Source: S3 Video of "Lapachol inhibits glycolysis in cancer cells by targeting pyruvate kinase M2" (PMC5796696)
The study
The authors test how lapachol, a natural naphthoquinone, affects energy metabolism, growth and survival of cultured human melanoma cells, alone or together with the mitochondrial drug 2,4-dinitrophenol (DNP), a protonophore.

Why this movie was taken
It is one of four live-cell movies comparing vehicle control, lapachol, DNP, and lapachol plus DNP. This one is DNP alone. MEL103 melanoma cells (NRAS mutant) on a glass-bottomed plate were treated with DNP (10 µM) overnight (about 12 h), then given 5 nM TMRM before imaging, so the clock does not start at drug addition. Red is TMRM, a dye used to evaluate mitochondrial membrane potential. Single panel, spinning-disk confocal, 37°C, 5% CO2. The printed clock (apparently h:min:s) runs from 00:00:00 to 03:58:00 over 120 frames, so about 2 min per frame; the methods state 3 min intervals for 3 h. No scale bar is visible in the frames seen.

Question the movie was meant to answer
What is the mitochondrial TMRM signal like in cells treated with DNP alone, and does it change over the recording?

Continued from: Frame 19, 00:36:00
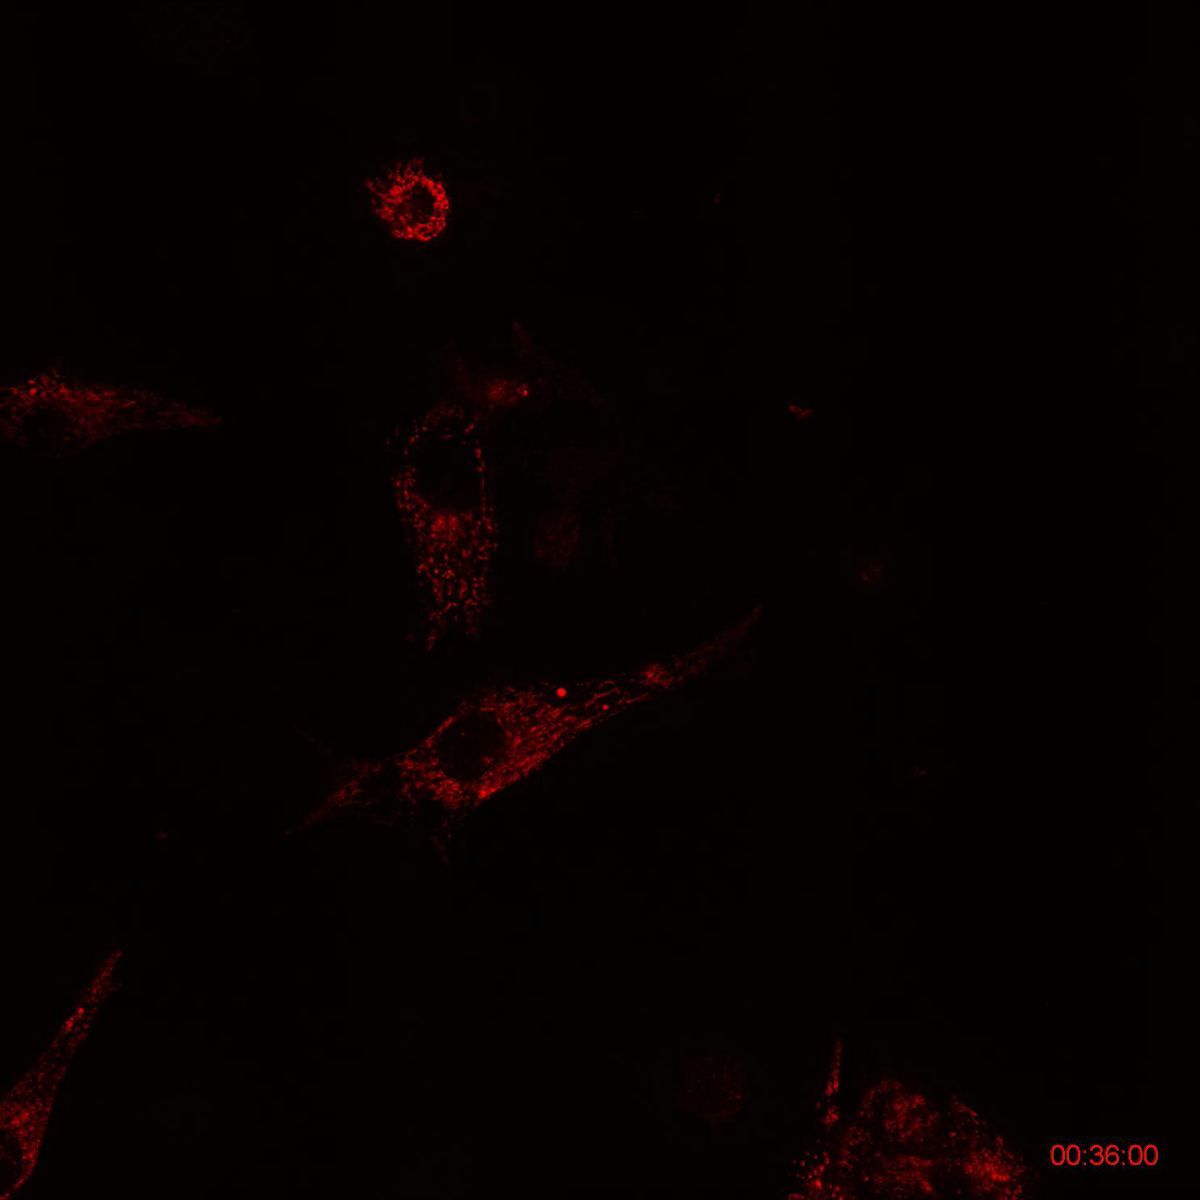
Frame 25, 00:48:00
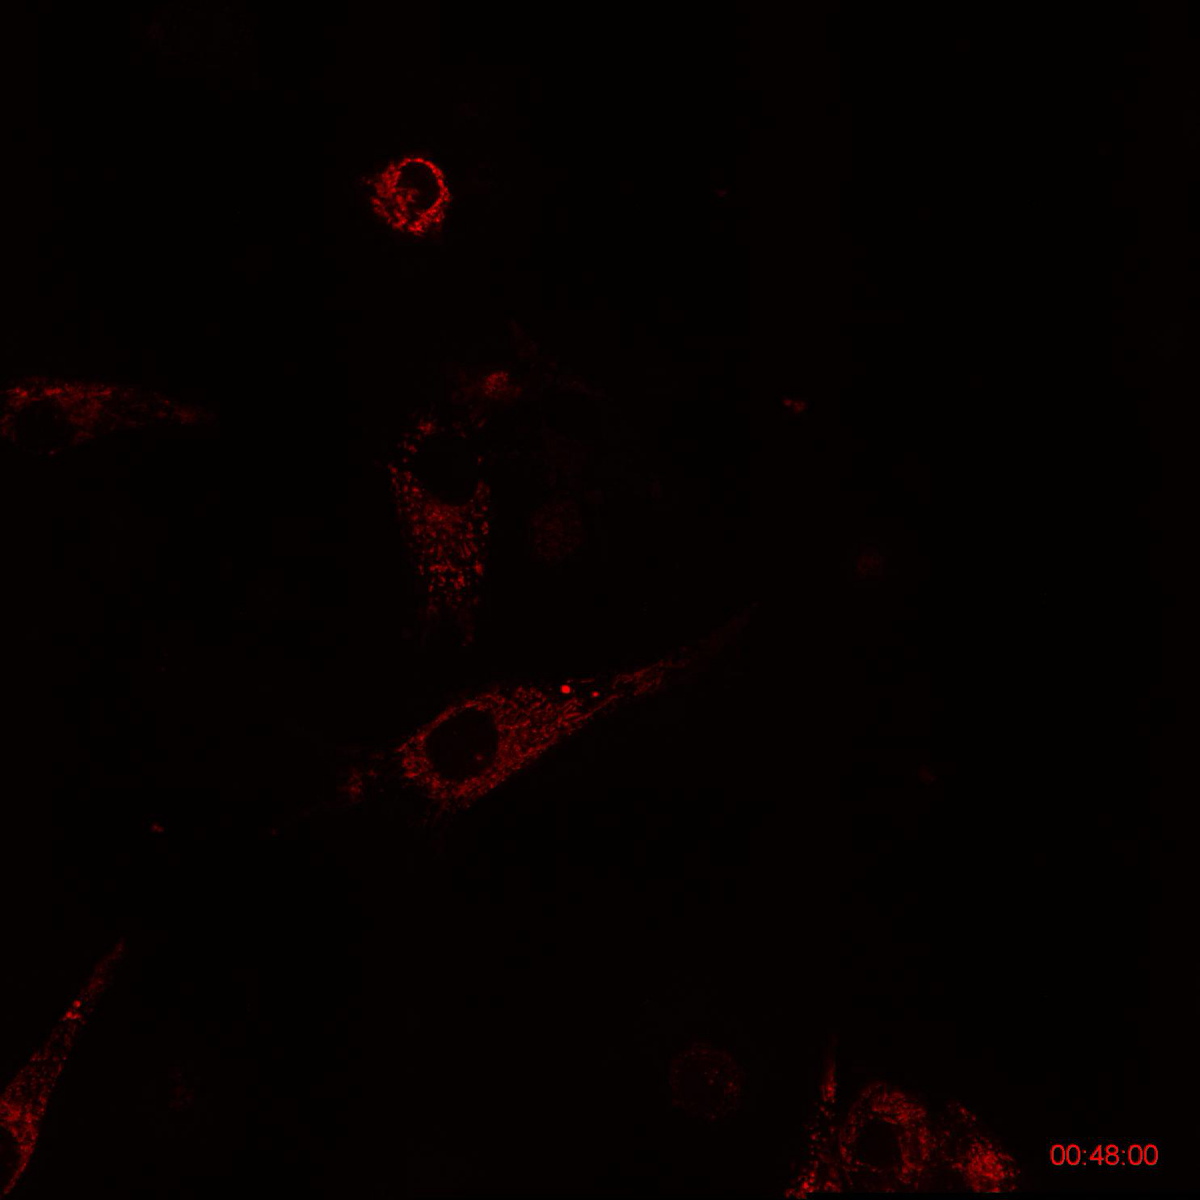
The mitochondria stay polarised through 48 minutes in the well-labelled cells: TMRM remains in discrete organelles, so the recovery after the blank frame was lasting. The signal is nevertheless lower than at the start, by about a third in the rounded, broader and spindle cells. Several nuclei become clearer, so a higher section contributes, but the decline has run through several focus cycles; bleaching, dye re-equilibration or a modest fall in potential remain possible.

The rounded cell now shows a smooth, oval, off-centre gap, with a thin mitochondrial rim on one side and most mitochondria packed on the other. This looks like an intact interphase nucleus, further weakening the mitosis idea, though no DNA marker confirms it. Most of the strands I took as modest support for spreading are no longer visible, so that support weakens too; the higher section may have missed them.

In the spindle cell's long process, a small TMRM-bright spot moves outward from the larger sphere until about 42 minutes, then one lies closer in again. This could be a mitochondrion reversing direction on microtubules, but two spots are present midway, so their identities may be confused. The sphere itself also lies somewhat farther from the nucleus by the end.

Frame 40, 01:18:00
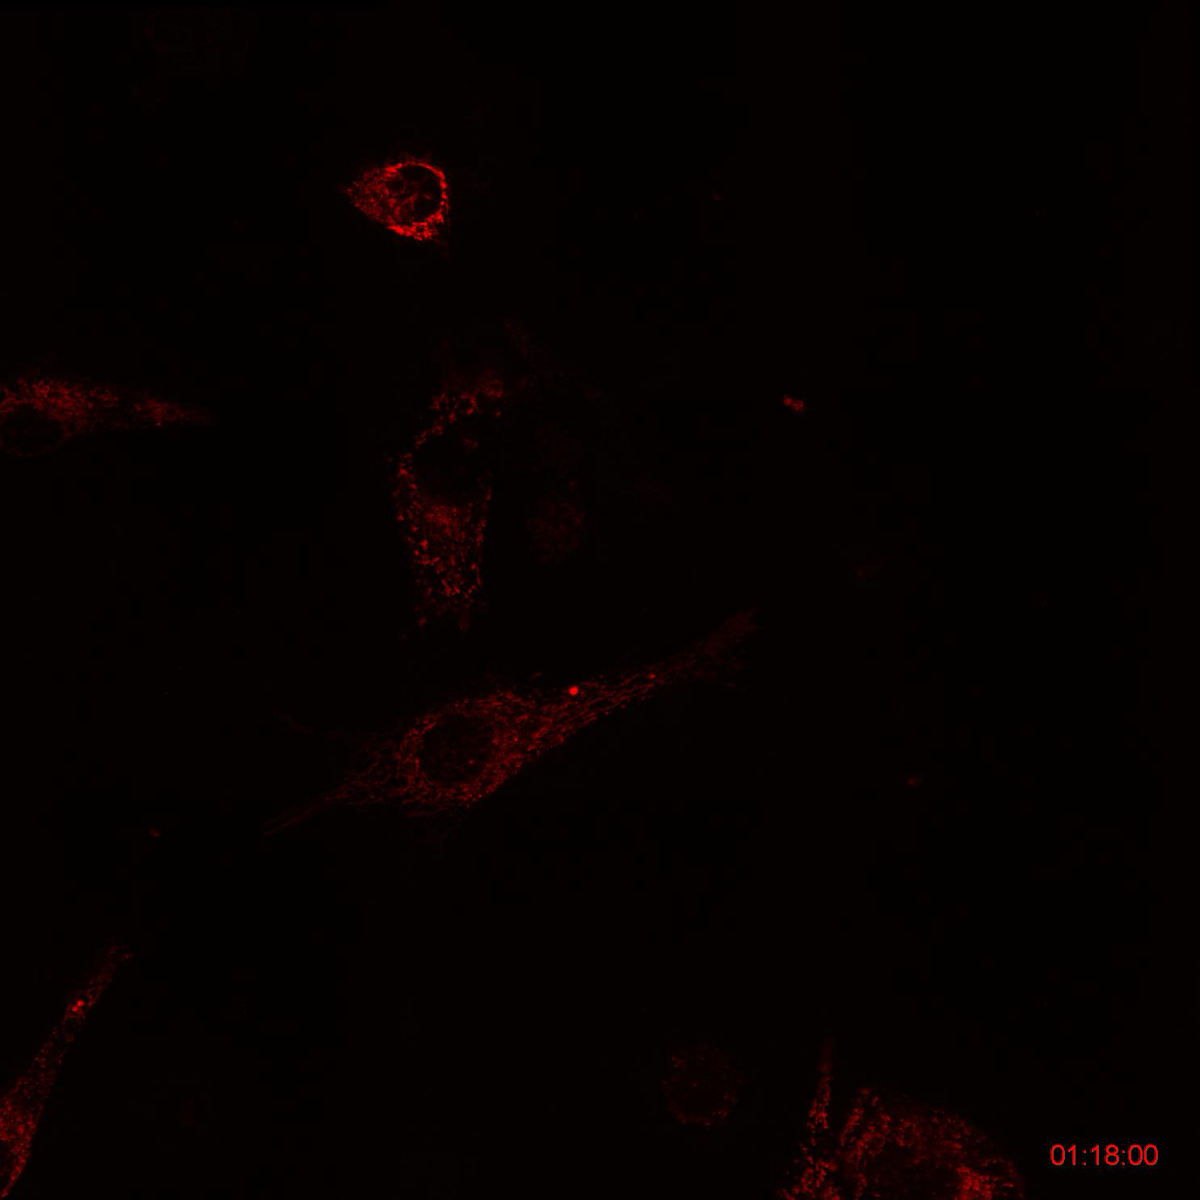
The formerly rounded cell now appears to be spreading and becoming polarised, which requires adhesion and a working cytoskeleton under DNP. From about 58 minutes its mitochondria fill a growing wedge on one side. By 64 minutes the cell is teardrop-shaped with a second, smaller corner, and it keeps this form to 78 minutes. The wedge appears before the spindle cell's fan-shaped ends return, so focus alone explains it poorly. I was therefore too quick at 48 minutes to discount spreading. The persistent off-centre gap, probably an interphase nucleus, argues further against mitosis. Mitochondria probably enter the wedge along microtubules; their weaker TMRM there may simply reflect a thinner region.

The well-labelled cells still have polarised mitochondria, but those of the spindle and broader cells have faded to a little under 60% of their starting signal. The fade persists as the section moves up and down, so focus is not a sufficient cause; bleaching or a modest fall in potential cannot be told apart here. The spindle cell's mitochondria include fine threads, whereas the broader cell's remain mostly dots, so any DNP-induced fragmentation is not uniform. The spindle cell's bright sphere has crept outward along its edge, widening its gap from the nucleus by roughly half a nuclear width since 22 minutes, while staying about as bright.

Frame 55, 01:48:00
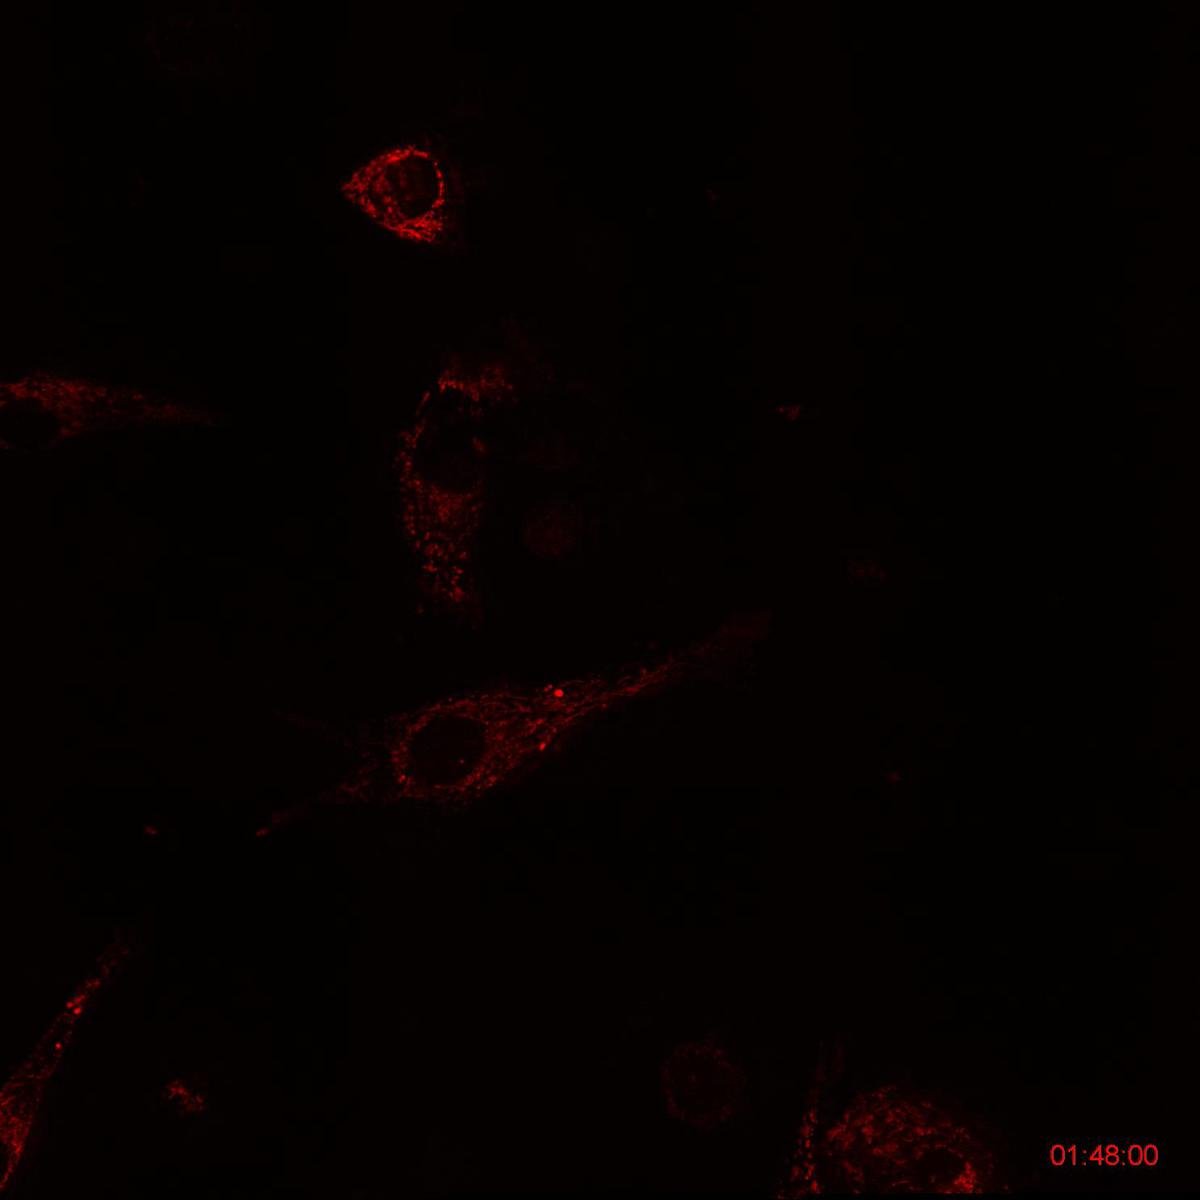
The newly spread cell keeps its teardrop outline and second corner for 30 minutes, but it is still enlarging at its edges. Its TMRM-labelled area grows by roughly a fifth, mostly as weakly labelled margin, and faint TMRM now lies outside the straight side beside the nucleus, probably thin cytoplasm. Mitochondria in its wedge now look almost as bright as those around the nucleus, with strands running toward the second corner. The organelles have probably filled in along microtubules, but a higher section could also brighten the wedge: the spindle cell's nucleus sharpens and its fans fade over the same period.

The spindle cell's attached bright sphere slips back toward the nucleus by about a quarter of a nuclear width, relative to the faint round body nearby. Any shift of the nucleus is too small to establish, so this is probably movement of the sphere along the edge rather than of the cell body. From about 1 h 30 min a second bright spot sits on the cell's opposite flank and persists.

The well-labelled cells retain TMRM-loaded mitochondria through 1 h 48 min, and the dimming of the spindle and broader cells has levelled off at about 56% of the start, which is compatible with a renewed balance between respiration and DNP's proton leak.

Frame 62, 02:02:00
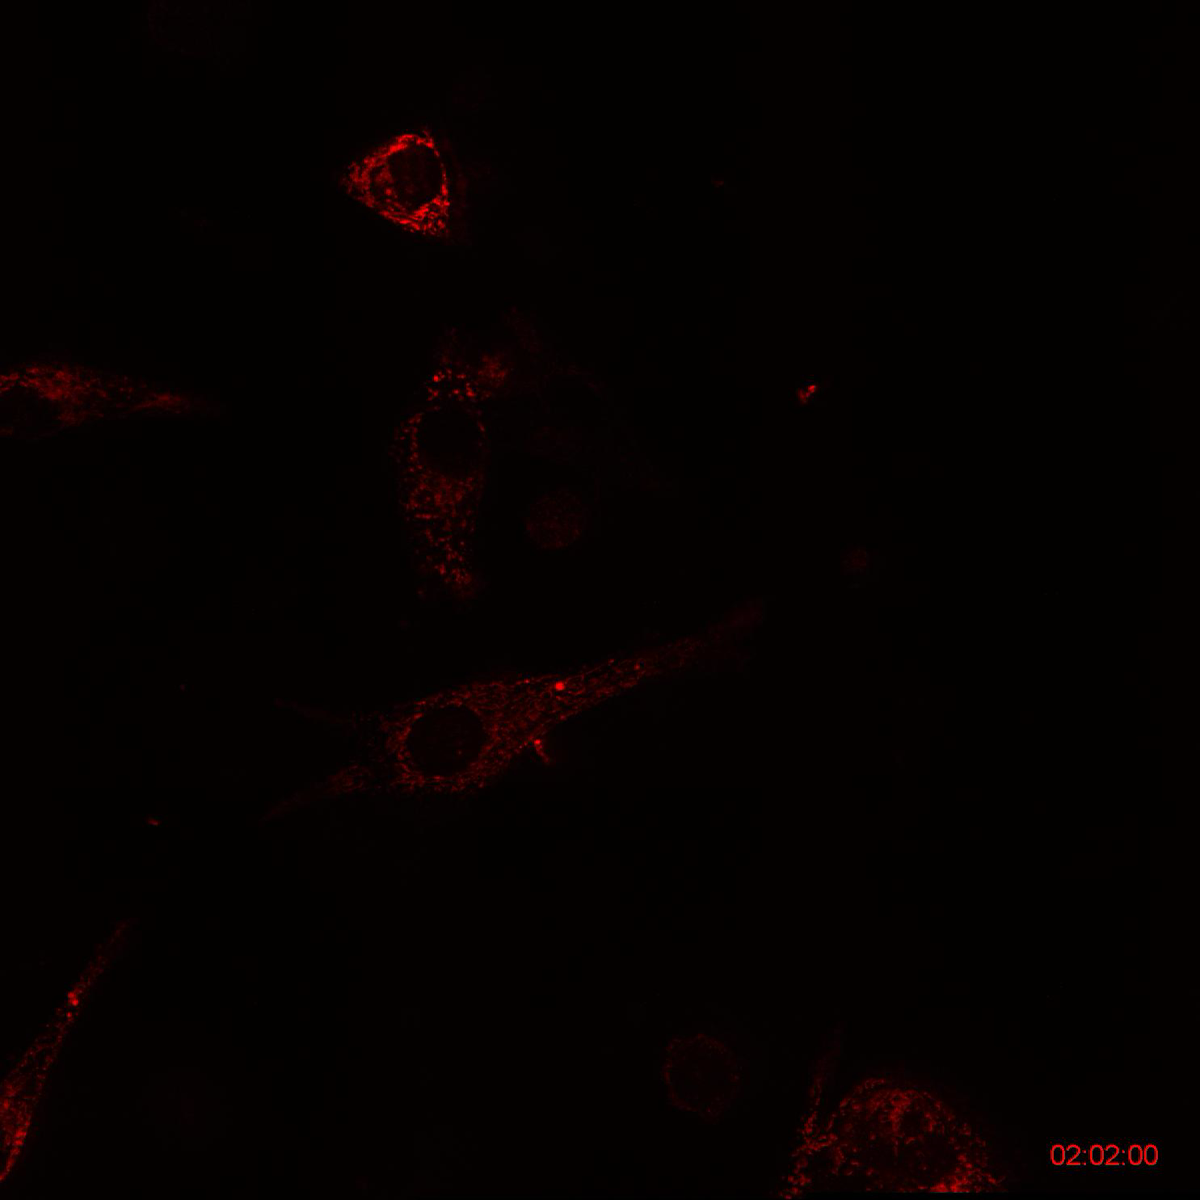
The newly spread cell goes from teardrop toward a triangle, so its outline is still being remodelled. Its second corner fills out with mitochondria, the side beside the nucleus straightens, and from about 1 h 52 min a small third corner shows at the opposite end of that side. A straight edge between corners suggests cortical tension strung between adhesion sites, though neither actin nor adhesions are labelled. The labelled area grows by less than a tenth, so this looks more like redistribution than further spreading.

In the broader cell, bright mitochondrial dots gather beyond the nucleus, opposite the main cluster. They may have been transported there, but the nucleus also sharpens, so a higher section may contribute. On the spindle cell's flank, the bright spot that appeared about half an hour ago stays in place and at the end projects a short TMRM-labelled streak. Its persistence shows a real object, but not whether it is a mitochondrion or an attached particle.

The well-labelled cells keep polarised mitochondria at a nearly steady, reduced brightness, so nothing suggests that DNP's leak is newly outrunning respiration.

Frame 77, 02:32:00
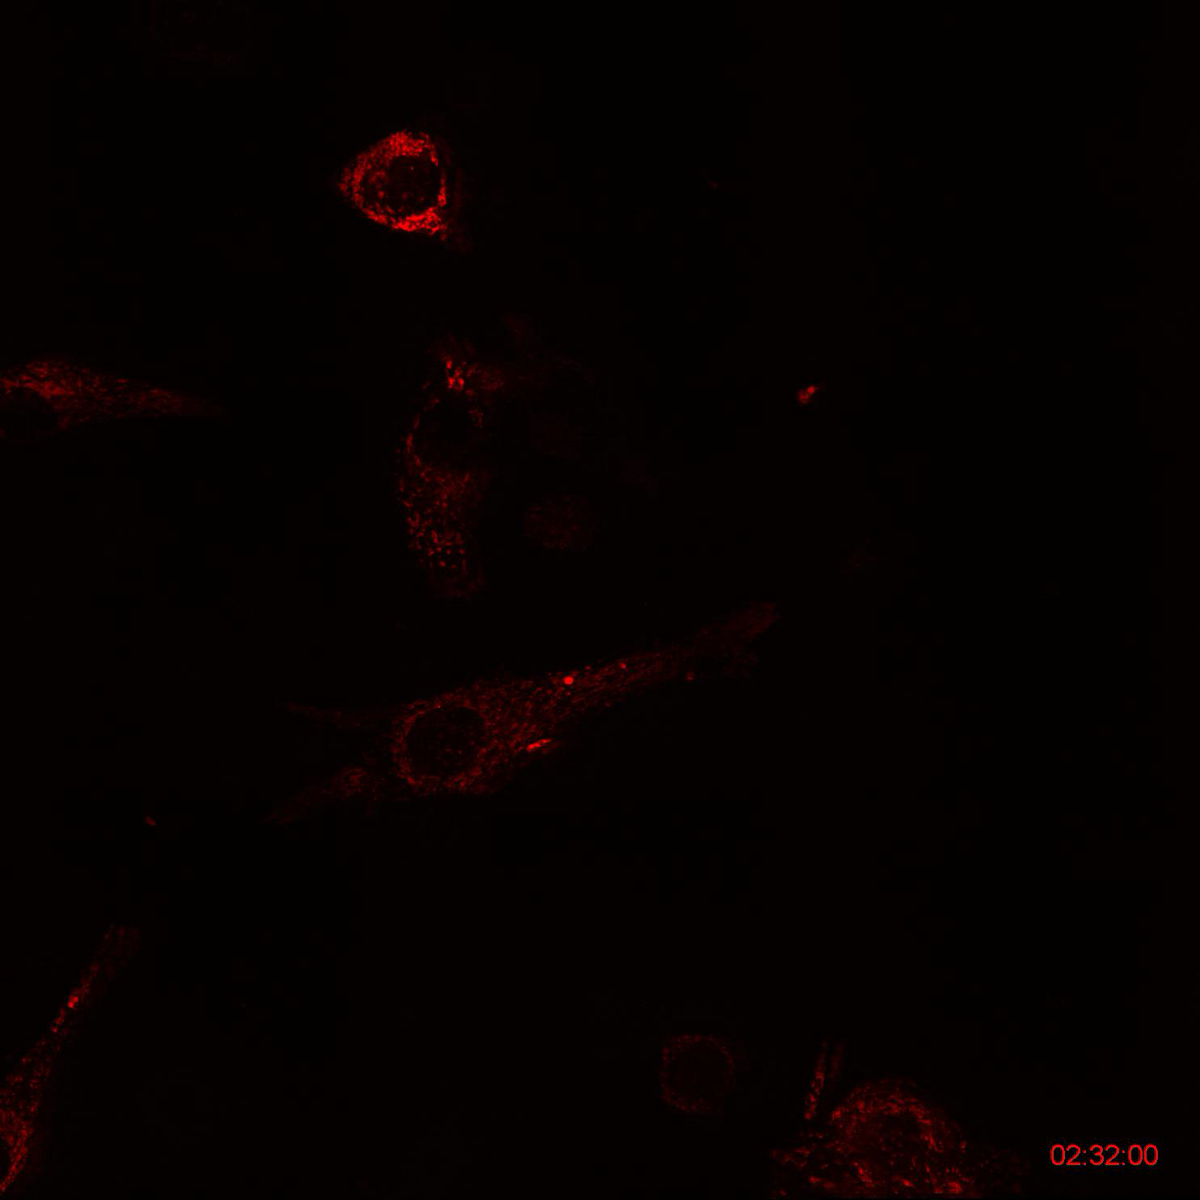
The newly spread cell stays triangular until about 2 h 22 min, then its sides bow outward over the last ten minutes, while mitochondria thicken into dense masses at the two corners flanking the nucleus. Cortical tension may be easing as organelles redistribute along microtubules. This is not detachment: the straight side beside the nucleus persists, and a faint tail trails from one corner. Its mitochondria look more granular than the strands at 2 h 2 min, which could mean fragmentation, but a different section through dense tubules would look similar. Its TMRM signal rises again, to about 80% of the start, so dimming is not one-way in every cell; more mitochondria in the section could explain this without a higher potential.

The broader cell's dots beyond its nucleus scatter, then regroup into a compact cluster by 2 h 28 min, so the earlier gathering was not steady one-way transport. The spindle cell's flank spot lengthens from about 2 h 18 min into a streak lying along the edge, probably an elongated mitochondrion or an attached fragment. Its bright sphere moves outward again, so it shifts both ways along the edge.

The well-labelled cells retain polarised mitochondria, with no further fall in the broader and spindle cells under DNP.

